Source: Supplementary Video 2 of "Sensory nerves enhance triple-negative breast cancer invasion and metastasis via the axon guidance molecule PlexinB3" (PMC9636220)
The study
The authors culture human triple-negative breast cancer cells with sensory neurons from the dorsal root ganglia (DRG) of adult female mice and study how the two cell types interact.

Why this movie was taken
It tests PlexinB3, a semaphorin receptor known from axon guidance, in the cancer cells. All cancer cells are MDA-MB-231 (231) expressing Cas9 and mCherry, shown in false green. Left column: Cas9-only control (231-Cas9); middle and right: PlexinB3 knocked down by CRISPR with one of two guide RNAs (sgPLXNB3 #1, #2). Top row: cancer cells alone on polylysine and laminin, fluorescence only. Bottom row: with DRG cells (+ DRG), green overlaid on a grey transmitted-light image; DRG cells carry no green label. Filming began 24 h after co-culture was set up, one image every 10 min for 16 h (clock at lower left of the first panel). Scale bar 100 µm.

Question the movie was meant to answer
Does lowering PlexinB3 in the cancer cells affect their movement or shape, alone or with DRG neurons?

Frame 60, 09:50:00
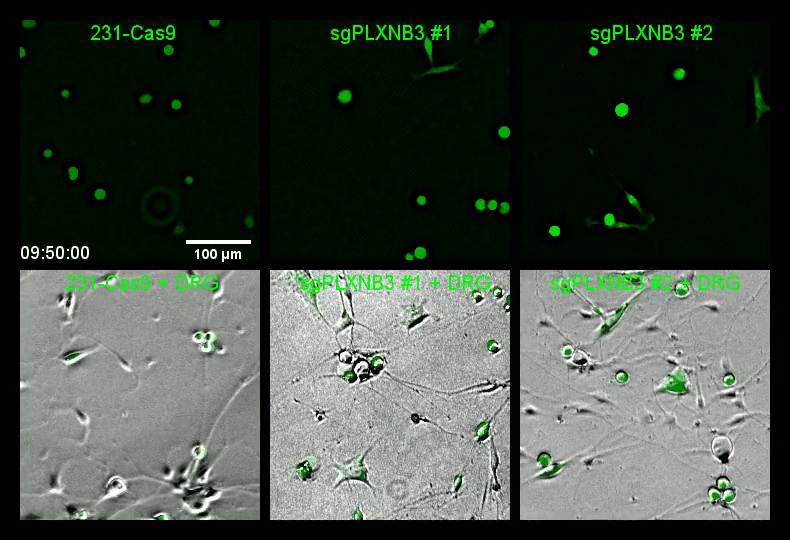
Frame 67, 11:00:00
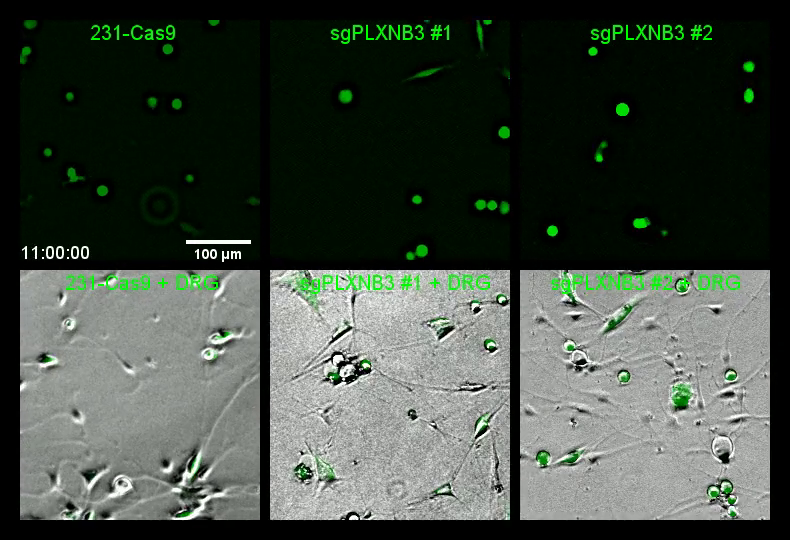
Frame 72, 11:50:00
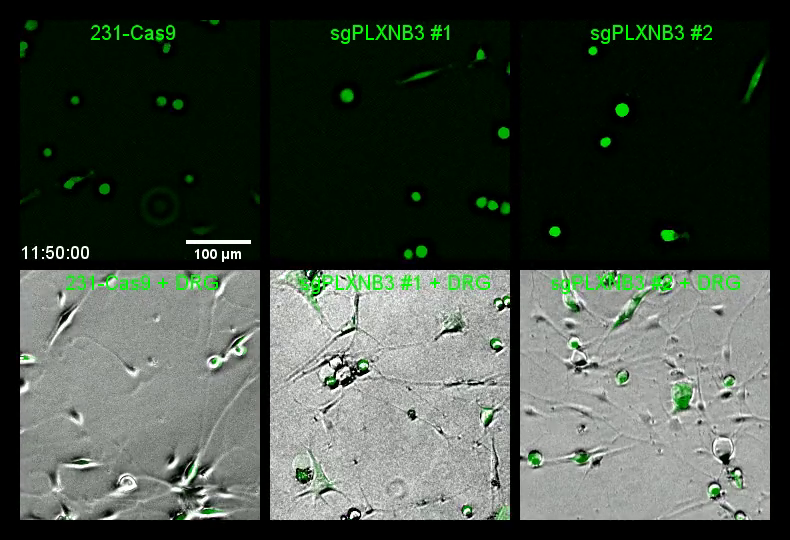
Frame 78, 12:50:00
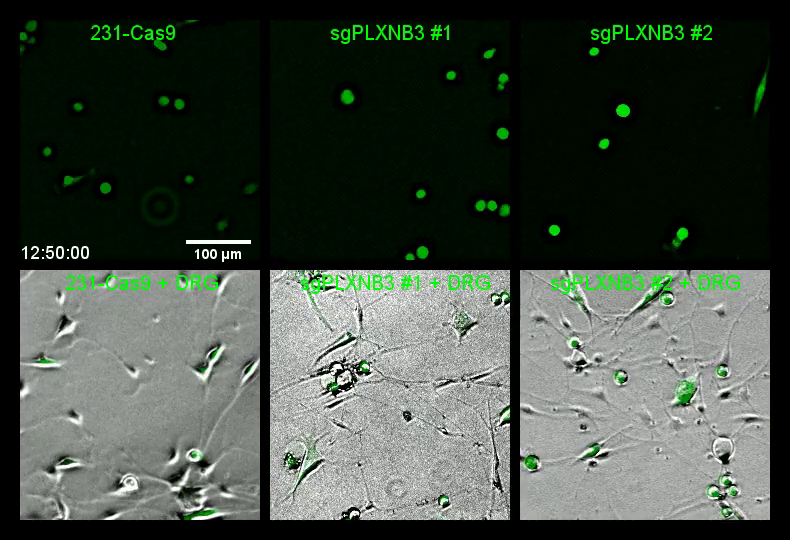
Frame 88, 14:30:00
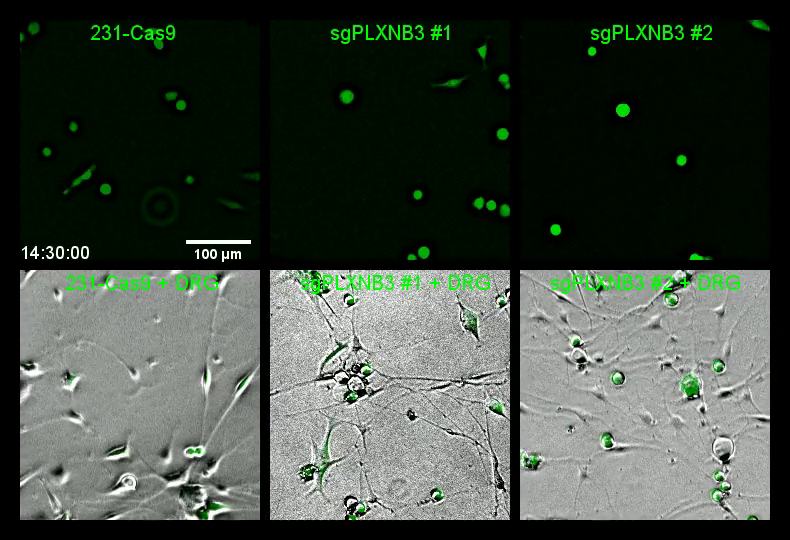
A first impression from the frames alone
Pale, balloon-like disc lasts for hours on the ragged guide #1 cell. Seen: a smooth sphere gathers dark beads from about 04:30. Some 4-5 h later, a smooth translucent disc about as wide as the cell, with little mCherry, appears against it and stays for several hours; by about 14:50 it is no longer clear. Known: one large clear membrane balloon after a blebbing phase is typical of lytic death or secondary necrosis. Inference: this is probably a slow death ending in membrane ballooning. A giant vacuole, a shed cytoplast or a flattened unlabelled cell could look similar. If it is death, ragged cells should not be scored as spreading.

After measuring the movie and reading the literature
Ragged cancer cell blows a lasting pale balloon
One knock-down cancer cell blebs for about five hours and then inflates a pale balloon that can be followed for another five, which looks like ordinary cell death, although no death dye was used and leakage from the cell could not be shown.

The cause of this event cannot be proved here: there is no death dye, nuclear marker or caspase readout. The one leak test I could run was inconclusive. Total mCherry signal fell 34% in this cell between frames 54 and 64, but three other cells in the panel fell 10, 26 and 40%, and the whole panel 29%.

What is seen is clear. One cancer cell in guide #1 + DRG, smooth until 04:10, starts to bead at 04:30 and blebs for nearly five hours. At 09:10 a pale cap appears and by 09:30 it is a disc about as wide as the cell, 26-28 µm where the rim could be fitted. No cell is close at that moment, so it is not a newcomer. It travels and turns with the remnant, so it is not dust, and is followed to 14:20. It begins clearly labelled, about ten times background, rather than empty, and later pales. The bright core shrinks 64% within 40 min as the disc forms, against +7, -33 and -18% in three reference cells. Cytoplasm thus moved into the balloon; whether it also leaked out is open.

Of 8 labelled objects in that panel at frame 57, 2 carry a balloon; none was noticed among 9 in guide #2 + DRG or 5 in the control. The second ballooning cell stays smooth and shows no comparable bleb phase, so long blebbing before the balloon is 1 of 2. Guide #2 has cells that bleb or break up late, without balloons. Video 1 and control show none, but optics and cell size make that weak.

The best explanation is ordinary death: blebbing, then one large membrane balloon, as in an uncleared apoptotic cell turning necrotic. Death is likely; the apoptosis-then-lysis route is inferred, and a pore protein is untested. How the balloon ends is hidden by a neighbour pressed against it.

The paper does not report it. Fig. 5, its enlarged images, Fig. 3 and Supplementary Fig. 5 show shape, speed, tracks and division. The shape plot used separate fixed images, so this cell is not in it; tracked speeds could include dying cells, since no exclusion is stated in the Methods. The Reporting Summary could not be read.

Such balloons are known: large membrane bubbles in drug-treated MDA-MB-231 cells, in other triple-negative cells, and blebbing followed by ballooning filmed in induced death. What remains is practical: check ragged cells for death before scoring them as spreading or slow.

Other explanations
Primary lytic death (necroptosis-, pyroptosis-like or accidental), ~15%: fits the second, smooth cell better than this one; needs inhibitors.
Dying cell with a sealed balloon (large bleb or apoptotic body, membrane not yet leaky), ~10%: not excluded, since net leak is unproven; paling alone may be stretching or display.
Giant vacuole or persistent bleb in a living cell, ~5%: a vacuole should exclude mCherry at once, but the disc starts filled; the remnant never respreads.
Shed cytoplast, ~3%: it stays attached and turns with the corpse for 5 h.
Unlabelled or incoming cell, ~1%: no cell approaches at frames 55-57; the labelled neighbour arrives at about 64-66.
Dust, focus or compression, ~1%: it moves and turns with the cell.
End of the disc at 87-90 (burst, deflated, hidden or taken up by the neighbour): cannot tell.

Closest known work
Nearest: PMC8297466 (opened): MDA-MB-231 and MCF-7 given triclabendazole develop large plasma-membrane bubbles, PI-positive, with cleaved caspase-3 and GSDME. Same line and look; differs in drug trigger and in having death markers.
PMC7870965 (opened): balloon-like bubbling in drug-treated TNBC cells, caspase-3/GSDME.
PMC5216131 (opened): time-lapse of blebbing progressing to membrane ballooning (secondary necrosis), DFNA5-dependent, macrophages and 293T.
PMC6994697 (opened): label-free time-lapse; post-apoptotic body cracks and ends in secondary necrosis; persisting large blebs in lytic death.
PMC5752838 (opened): review. PMC12401683 (opened): NINJ1 and stability of apoptotic bodies.
PMC6288192, PMC12779560 (abstracts only).
Left as new: only the setting (untreated PlexinB3-low cells with neurons) and a ~5 h duration in one cell; neither is a new kind of event.

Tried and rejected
Leak test: net green loss compared with three reference cells; failed to separate the corpse (-34%) from the references (-10, -26, -40%).
Automatic circle fit for a growth curve: jumped between rim and corpse (r 5-14 px); no growth rate claimed.
Integrated green for the second balloon: window includes a neighbour and the tracker drifts; only pictures used.
Core area by two methods disagrees in timing (173, 109, 80, 44 px at frames 55-58; a check: 160, 156, 57 px at 54, 56, 58), so the drop is dated only to frames 55-58.
Death rates per condition: not claimed. Control + DRG: rounded debris-like cells, no clear balloon, other optics. Video 1: none seen in sampled frames. Monoculture panels: no transmitted light.
PlexinB3 and cell death in breast cancer: nothing direct found.

